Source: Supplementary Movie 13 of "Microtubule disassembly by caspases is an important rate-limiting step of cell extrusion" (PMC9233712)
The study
The authors film the pupal notum of living Drosophila, a single-layer epithelium on the back of the thorax, to study cell extrusion, the process by which dying cells shrink their apical surface and are expelled from the tissue. They ask how the cytoskeleton and effector caspases (the proteases that carry out apoptosis) take part.

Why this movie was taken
To view microtubules and effector caspase activity together in the same living cells. pnr-Gal4 drives two transgenes: alpha-tubulin-mCherry, which marks microtubules, and GC3Ai, a GFP-based sensor that becomes fluorescent when effector caspases are active. No drug or light activation is mentioned. Three panels, left to right: merge (GC3Ai green; tubulin apparently magenta), alpha-tubulin-mCherry alone in grey, GC3Ai alone in grey. The printed clock runs from 0 to 45 min over 10 frames, so about 5 min apart. Scale bar 5 µm. The full caption was not available; the pupal age and exact projection are not stated for this movie.

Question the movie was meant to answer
In a cell with caspase sensor signal, how do the microtubule signal and the cell's apical shape behave over time, compared with its neighbours?

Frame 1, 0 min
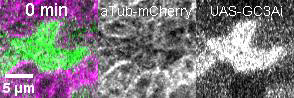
The pupal notum is a single sheet of epithelial cells held together by apical junctions. It removes some of its cells without opening a gap: a cell shrinks its apical surface while its neighbours close in and keep the barrier sealed. In this tissue, effector caspase activation is known to precede and be required for extrusion, yet many cells activate caspases transiently and stay (PMC13687027). Cortical actomyosin is the usual candidate for the driving force, but epithelial cells also carry an apical microtubule network that could help the apex resist shrinkage. Filming tubulin and caspase activity together tests whether that network changes as a caspase-positive cell constricts.

One cell has already activated its caspases: GC3Ai fills its cytoplasm far above the level in most neighbours, with a weaker signal beside its left end that may belong to another cell. GC3Ai fluorescence follows cleavage and maturation of the sensor, so activation began before this frame. The cell is still broad, roughly 14 µm across, with arms reaching between its neighbours, so extrusion is at most at an early stage. Its microtubule signal is dim and patchy, about 60% of that in the cells below, and darkest in its right arm. Microtubules may already have been lost, but the upper-right neighbour, with little GC3Ai, is about as dim, so lower tubulin expression or a different depth within the cell could look the same.

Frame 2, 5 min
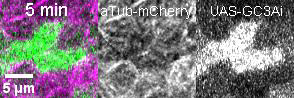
The caspase-positive cell has not measurably begun to shrink. GC3Ai stays high throughout its cytoplasm and the filled area is within a few per cent of its starting value, although the notch between its left and right arms has changed and the left arm now looks fuller and merges with the weaker signal beside it. Caspase activation therefore precedes any clear constriction by at least these 5 min. Mature GC3Ai persists, so current caspase activity would show in the rate at which it brightens (PMC13687027); here the signal sits near the top of the display range, so that rate cannot be read.

The cell's microtubule signal is still low and grainy, with a few short bright patches but no continuous array. The neighbours below it show a sharp peripheral ring or a dense meshwork, and long filaments have come into view in the cells above. Microtubules can rearrange within minutes, but a small focal shift could also reveal these structures. The contrast with the cells below persists, yet the bodies of the cells above are only slightly brighter than the caspase-positive cell, so a sparse network is not clearly specific to it.

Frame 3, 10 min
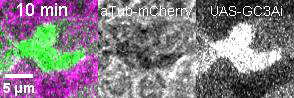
The caspase-positive cell is probably starting to give up area, by somewhat under a tenth in these 5 min. Its arms have thinned, the upper one is shorter and rounder, and the edges between them curve inward where neighbours bulge in. The tips still reach about as far apart, roughly 12-13 µm, so the cell is narrowing between its contacts rather than closing like a ring. One possibility is that it resists its neighbours less, but contraction of its own cortex could also contribute. Its left end now tapers to a point, with the dimmer GC3Ai signal beyond it, which supports that signal belonging to a second cell.

The microtubule contrast is clearer: a dark band follows the lower body and right arm, and the short bright patch seen at 5 min is gone. The contrast improves chiefly because the upper-right neighbour has brightened, while the mean signal inside the caspase-positive cell has hardly changed. The long filaments above and the sharp ring below have also faded, so some change in focus remains possible. Narrowing has therefore begun in a cell whose microtubule signal was already low, without a measurable further drop.

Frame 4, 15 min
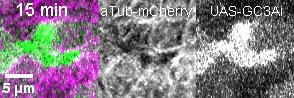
The caspase-positive cell keeps losing area, by about a tenth, mainly by thinning. Its lower edge has moved in by almost 1 µm, its right arm is slimmer and the right tip has pulled back by no more than about 0.5 µm, while the upper lobe persists. The shrinkage is therefore uneven, with neighbours, chiefly those below, taking up the space between the remaining extensions.

Microtubule signal is lowest in the lower body and right arm, forming a sharply bounded dark patch. Rims and filaments in adjacent cells are crisp again, so defocus is a weaker explanation for this patch, supporting a local lack of microtubules in the part that is narrowing. The upper lobe is less clearly depleted, though signal from other depths may contribute there. A tubulin line along the border above the right arm, faint at 10 min, is now bright. It lies at the outer edge of the GC3Ai signal, so it probably belongs to the upper neighbour, whose microtubules may be aligning along the contact as it advances, but the two sides cannot be resolved.

The connection from the left end to the dimmer GC3Ai signal has narrowed to about 2.5 µm. It could be an arm of this cell or its contact with another.

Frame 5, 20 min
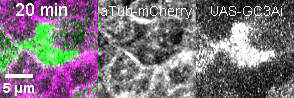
The caspase-positive cell keeps constricting, losing a further tenth or so of its area. Its GC3Ai-filled body has become a more compact wedge: the right tip has pulled back by about 0.7 µm, and the upper lobe and left connection are slimmer, the latter now under 2 µm. The central body has changed little, so the loss is coming mainly from the extensions, perhaps because cortical tension is smoothing the cell's edges or neighbours are pressing in between them.

Microtubule signal stays low and grainy in this body, ending sharply against bright tubulin in the cells below. A straight tubulin line now marks its lower-left contact and continues across the narrow left connection. Microtubules are probably aligned along a border there, in either cell; crossing the connection, they would fit a boundary between this cell and the GC3Ai beyond. The line above the right arm has gone, so that neighbour alignment was not a lasting state. The upper-right neighbour has also darkened, with a round void that may be its nucleus. The tubulin contrast on that side is therefore weaker evidence for depletion specific to the caspase-positive cell.

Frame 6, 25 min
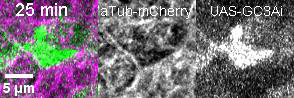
The caspase-positive cell makes one of its largest losses so far, about a sixth of its area in 5 min, now chiefly from its upper lobe, which has narrowed to about 2 µm and drawn down slightly, leaving a knob on a thinner neck. The main body has not clearly shrunk: its right tip holds, and its outline is a straighter-sided triangle. The left connection has thinned to about 1 µm. Straight edges would fit contacts under tension, though the frames cannot say whether the cell's own cortex or its neighbours pull on them.

Microtubule signal is again lowest in the lower body and right arm, as a dark wedge ending abruptly at the bright meshwork of the cells below. The upper-right neighbour keeps its dark, probably nuclear void, but shows more filamentous signal between that void and the wedge. This partly restores the contrast on that side that I had discounted at 20 min. The line along the lower-left contact persists but is thinner and dimmer, so microtubules there may have dispersed or shifted slightly out of focus.

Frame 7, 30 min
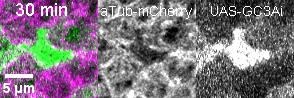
The caspase-positive cell has almost paused: its GC3Ai-filled area is nearly unchanged over these 5 min. The upper lobe has thinned further to a slender stalk, while the main body stays broad, and the right tip is blunter but has drawn back by at most about 0.5 µm. The arm's upper edge curves inward again instead of staying straight. Constriction is thus uneven in time as well as in place, with the extensions giving way before the centre.

The microtubule-poor wedge has shortened at its right end more than the cell itself, and bright tubulin now overlaps the blunted tip. Neighbours may be riding over or under the tip as they move in, although their microtubules could also have been redistributed locally. The wedge's lower margin is greyer, but no continuous array has returned inside it. The line along the lower-left contact is no longer distinct, so it too was transient or confined to another focal level.

GC3Ai beyond the left end has recovered from a dip at 25 min to about its initial level. A deeper part of this cell, or a second cell, moving through the imaged plane could explain it; the change does not show caspases switching on there.

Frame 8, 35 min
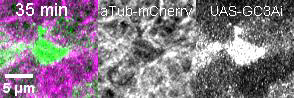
The caspase-positive cell is constricting slowly, losing about a tenth of its area, and is now mostly a compact body. Its right tip has pulled back by about 0.5 µm and its lower edge has moved in by about 0.7 µm, leaving the main GC3Ai-filled body 7-8 µm wide, and the upper stalk has thinned and dimmed to a faint knob. After its extensions have mostly gone, the central body too is beginning to give way.

The microtubule-poor area matches this smaller body, with only grainy signal inside. Bright tubulin again lines its upper-right border, continuing around the corner of the adjacent neighbour, and another band still flanks its right tip, where the cell's own arm lay at 0-10 min. These are probably neighbours' microtubules along the contacts as they move in, but the upper-right neighbour's dark void has also broken up, so a change in focal level may have exposed them.

The GC3Ai beyond the left end covers about the same area and is about as bright as at 15 min, with only a narrow neck joining it to the body. Tubulin overlapping it has risen markedly in these 5 min, which again favours a second cell with a different microtubule state, though overlap in depth is not excluded.

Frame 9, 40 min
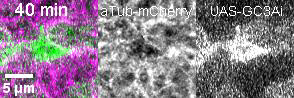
The caspase-positive cell has flattened: its lower edge has risen by up to about 0.5 µm and the upper stalk is a faint spike, so the main body continues to lose area slowly while the total changes little. The right tip has not kept retracting. A thin GC3Ai point reaches about 1 µm farther right than at 35 min, so the small retractions of that tip since 25 min may partly reflect focal level rather than steady withdrawal.

GC3Ai has become dimmer and grainier within the body, back to about its 0-5 min level. The cytoplasm may be leaving the imaged plane as the cell starts to sink, but noise has increased throughout and the neighbours below now show dark voids between bright rims, so a focal or display change could also lower the signal. Falling caspase activity is a poor explanation because the mature sensor persists.

Microtubule signal remains lowest inside this smaller body, while bright tubulin persists beyond its right end. The low signal has therefore lasted through the constriction, with no array reforming.

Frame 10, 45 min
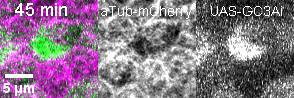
The caspase-positive cell takes its largest single step, losing about a quarter of its area in 5 min, but has not finished extruding. Its GC3Ai-filled body is now a blunt, curved mass 6-7 µm wide, a little over a third of its starting area. Its pointed right tip has withdrawn by 1.5-2 µm, and a diffuse haze replaces the upper spike. Neighbours have probably closed in where its extensions lay, though a deeper, rounder part of the cell could look similar. GC3Ai still fills the body at about the level of 40 min, so the cell has shrunk much further without its remaining sensor signal fading.

A dark gap now separates the body from the GC3Ai to its left, making a second cell more likely than a continuous arm, although an arm that has just withdrawn or parted is not excluded.

Microtubule signal remains low in the body, darkest on its left and grainy on its right, against bright meshwork and rims below. The upper-right neighbour again has a dark void, and the bright tubulin beyond the right tip has faded somewhat while staying above its 0-10 min level. Overall, sparse microtubules accompany constriction in this cell, but with the signal already low at the start, the movie cannot show whether their loss triggers it.

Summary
The notum epithelium removes a cell by shrinking its apex while neighbours keep the sheet closed. The cell followed here had already activated effector caspases at 0 min: GC3Ai filled a branched cell about 14 µm across. Its filled area barely changed by 5 min, fell by about 40% between 5 and 25 min, slowed between 25 and 40 min, then dropped by about a quarter in the last 5 min. Its lower edge moved in by 15 min, its right arm shortened, and its upper lobe narrowed to a stalk by 25–30 min. At 45 min it was a rounded mass 6–7 µm wide, a little over a third of its starting area, and extrusion was unfinished.

Its microtubule signal was sparse from the start, about 60% of that in the cells below, and showed no sustained further fall. The dark region, already visible in the right arm at 0 min, stood out more sharply from 10–15 min and shrank with the cell; no continuous array returned. Cells below kept meshworks or bright rims, but the upper-right neighbour was often as dim without being seen to constrict. Less microtubule support could probably make the apex easier to deform, whether the force comes from its own cortex or from neighbours.

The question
Partly answered. The caspase-positive cell loses more than half its visible area between 0 and 45 min, and its tubulin stays low while the neighbours below retain brighter networks. The contrast is clearest at 25 and 45 min. Its sharpening by 10 min comes mainly from a brighter neighbour above, not from a measured drop inside the cell. With GC3Ai high and tubulin low at 0 min, there is no healthy baseline, and depletion at the onset of constriction cannot be tested here. Other work from the pupal notum reports that microtubule disassembly by caspases promotes the initiation of extrusion (PMC13687027); this movie is compatible with that, but one unperturbed cell cannot show that caspases remove microtubules or that their loss drives extrusion. Focus changes, and dark voids in neighbours, weaken comparison in single frames.

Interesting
The cell withdraws its extensions before its centre, and in bouts: fast to 25 min, slow to 40 min, fast again by 45 min. Tension may differ among contacts and over time. I am fairly sure of the shape change, less so of the bouts, since focus also shifts. A junction marker with myosin imaging and laser cuts at individual edges would test this.

GC3Ai left of the cell fluctuates without a lasting rise, while the tubulin overlapping it becomes much brighter by 35 min, and a gap separates it at 45 min. It is probably a second cell that keeps its microtubules despite past caspase activity. This would fit other work in this tissue, where GC3Ai level alone predicts death poorly and the current rate of sensor production predicts it better (PMC13687027). Confidence is low because depth overlap remains possible. Membrane-labelled stacks and longer, unsaturated tracking of both signals would help.

A straight tubulin line marks the lower-left contact at 20–25 min, crosses the narrow left connection, and is no longer distinct by 30 min. Microtubules may briefly align along a tensed border, perhaps the one between the two caspase-positive cells. Confidence is low, since focus could produce it. Mosaic tubulin labelling would show which cell owns it, and faster stacks with a microtubule plus-end marker would show whether it is dynamic.

